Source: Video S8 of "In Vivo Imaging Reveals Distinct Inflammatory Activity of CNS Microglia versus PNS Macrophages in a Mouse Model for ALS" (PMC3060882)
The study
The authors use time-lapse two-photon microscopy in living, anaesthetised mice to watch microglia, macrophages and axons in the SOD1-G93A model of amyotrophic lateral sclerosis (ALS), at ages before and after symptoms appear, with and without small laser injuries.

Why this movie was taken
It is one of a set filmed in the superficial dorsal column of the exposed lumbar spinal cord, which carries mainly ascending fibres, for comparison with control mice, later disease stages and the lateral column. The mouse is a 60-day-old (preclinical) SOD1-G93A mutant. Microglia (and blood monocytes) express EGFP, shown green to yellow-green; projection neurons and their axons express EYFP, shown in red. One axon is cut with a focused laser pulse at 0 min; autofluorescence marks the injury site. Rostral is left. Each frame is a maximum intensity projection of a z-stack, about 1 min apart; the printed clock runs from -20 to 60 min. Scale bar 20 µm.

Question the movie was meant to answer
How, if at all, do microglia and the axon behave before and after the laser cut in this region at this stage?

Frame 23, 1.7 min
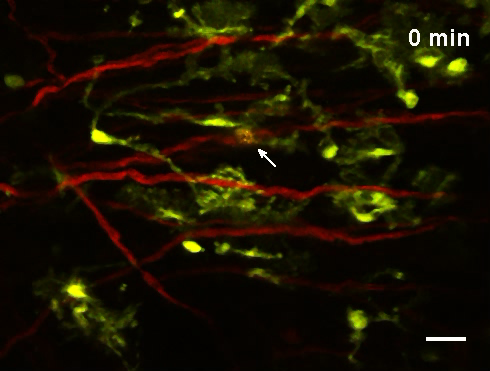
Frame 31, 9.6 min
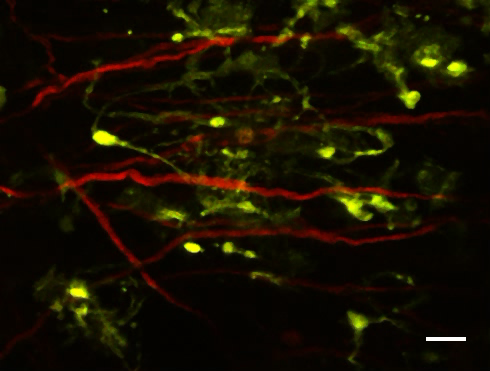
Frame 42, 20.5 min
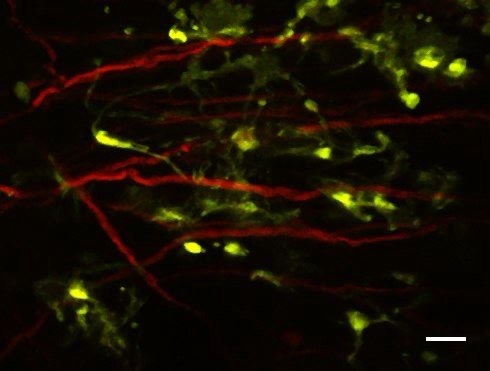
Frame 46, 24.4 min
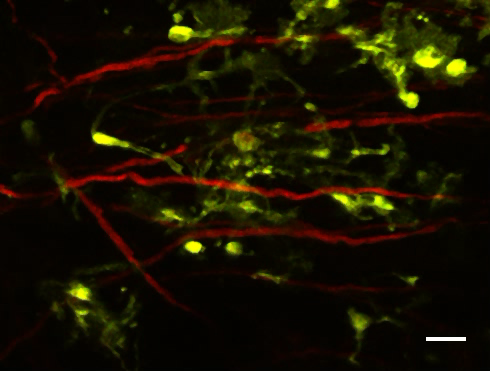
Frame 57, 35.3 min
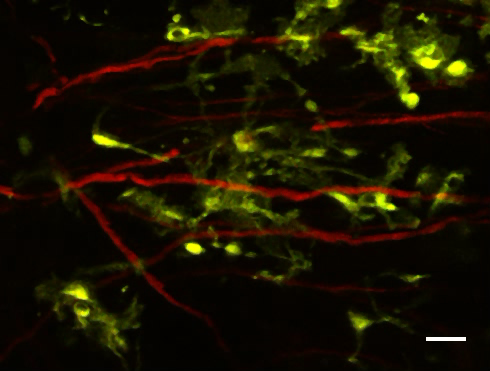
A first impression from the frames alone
A second break opens far from the laser cut, where the axon was already dim. The notes measured lower EYFP at this spot before the cut. After the cut the spot falls to background by about 13 min, is a clear gap by 22 min and never closes, while the axon nearer the lesion stays bright. A preformed narrow or excitable site, such as a node of Ranvier, branch point or existing constriction, may fail first, so damage would spread in jumps rather than only by erosion from the tip. The lasting gap and its match to the dim site are seen in the frames. The node identity is inference. A dip out of the imaged depth could make the early part look like a break, but not easily the later widening.

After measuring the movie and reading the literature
Cut axon breaks again at a distance
About 20 minutes after a laser cut a mouse spinal cord axon, a second lasting break opened roughly 54 micrometres away and stranded a piece of axon; this is the known early fragmentation of cut axons, and breaks in two other movies did not fall on spots that were already dim.

The test that the interpretation most needs came out against it. If cut axons break at pre-existing dim sites, breaks elsewhere should also fall on dips. In S8 the break does, 1 of 1, but that case prompted the idea. In the two other movies measured, none do: 0 of 2 in S7 and 0 of 7 in S2 within 3 px, against a chance rate of 0.23 and 0.13 per break. S2 is a weak test because its depth jumps and its axon is beaded, and one of its seven sites was dark beforehand. Node or membrane labels, calcium and z-stacks are unavailable here.

The break itself is real. In the one axon cut in S8, a gap opens in the caudal stump about 54 µm from the wound and strands a piece of axon. The spot sits at 0.61-0.71 of its flanks before the cut, 0.40 at about 15-18 minutes and 0.23 by about 21 minutes, and does not recover. The stranded piece shortens from the lesion side and the main stump withdraws with a bright blunt end, so the gap grows from about 5 to 28-30 µm. A dip out of focus would not do that.

Two details need correction. At 13 minutes the whole cut axon has dimmed, so the site was not selectively dark; it stands out only from about 16-20 minutes. The crisp gap at frame 43 coincides with opposite brightness changes in undamaged axons, probably a refocus, so the exact onset is uncertain.

The best account is acute axonal degeneration. The paper's legends describe interruptions and swellings on both sides of such cuts, and Figure 3A shows this very fragment without comment; Figure 2 measures microglia only. A comparable remote break appears in one control dorsal movie, S7, about 85 µm from the cut, so the mutation is not required. Others report this fragmentation within minutes to hours and up to 500 µm from lesions. The notion that degeneration jumps from internode to internode is old, credited to Lubinska for peripheral nerve.

The dip at the S8 break is genuine in uncorrected red, but 14-19% of positions in that stretch lie within 2-3 px of some dip, and other dips there did not open as remote gaps. In S7 a deep dip at x=185 survived while the axon broke 5 px from a shallow one. What is seen is a remote break with retraction; what placed it is untested. Cytosolic label may also part before the membrane. I score it as a known process well shown here, with little left as new.

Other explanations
(a) Break at a preformed weak site (node, constriction, branch): about 12% as a general rule; about 25% for this one axon. FOR: 1 of 1 in S8, within about 2 px, dip stable over 22 baseline frames. AGAINST: 0 of 9 breaks in S7 and S2 lie within 3 px of a dip; in S7 a deep dip at x=185 survived (late 0.95 of flanks); in S8 other dips did not become remote gaps; no node or myelin label; no branch at the gap (twig at x~425). Limits: S2 has depth jumps and a strongly beaded profile, and several px of mismatch could arise from drift or stump retraction (nearest S7 break is 5 px off).
(b) Axon dips out of the imaged depth: about 5% for the lasting gap, but likely contributes to the abrupt look at frame 43. AGAINST: the gap ends round up and move over 40 min.
(c) Two overlapping axons taken for one: about 7%. FOR: a faint fibre runs alongside and there is a small lateral step. AGAINST: segments align end to end at frames 43-48 and dim together after the cut.
(d) A microglial process cut or hid the axon: about 5%. FOR: green process at x~330-370 in frames 30-36. AGAINST: gone by frame 38-40 while the gap stayed.
(e) Bleaching: under 5%; neighbours steady overall.

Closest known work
Nearest: PMC7677840 (opened in passages). It lasers ascending sensory spinal axons and shows acute fragmentation, with fragments by about 65 min with cytosolic GFP and later with membrane GFP. Same process, axon type and time; no analysis of break position against earlier dim sites in the passages read.
PMC3060882 (source, opened in passages): same event class, same panel.
PMC6588497 (opened in passages): after laser cuts, fragmentation and lesser retraction spread both ways for hours.
PMC5109185 (opened in passages): acute degeneration spans up to 500 µm within hours; 54 µm is well inside.
PMC549193 (opened in passages): peripheral nerve; credits Lubinska with degeneration 'jumping from one internode to another'. The jump idea is old, for a later process.
PMC4437044 (opened in passages): dieback distance at 8-48 h.
PMC4102831 (opened in passages): nodes change after spinal injury; not single-axon breakage.
Left as new: only the untested match of break to dim site, which failed in the two other movies measured.

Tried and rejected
Repeated frames (none); lateral drift (up to ~2.4 px, corrected); bleaching; green bleed-through as cause of the dip at 354 (absent there, present at 325); selective loss by 13 min (whole axon had dimmed); uniquely dimmest site; general dim-site rule (0 of 9 elsewhere); S4, S5, S9 as repeats (crowded or beaded before injury). Cannot be run here: node or myelin labelling, calcium imaging, z-stack inspection, many cuts at set distances.

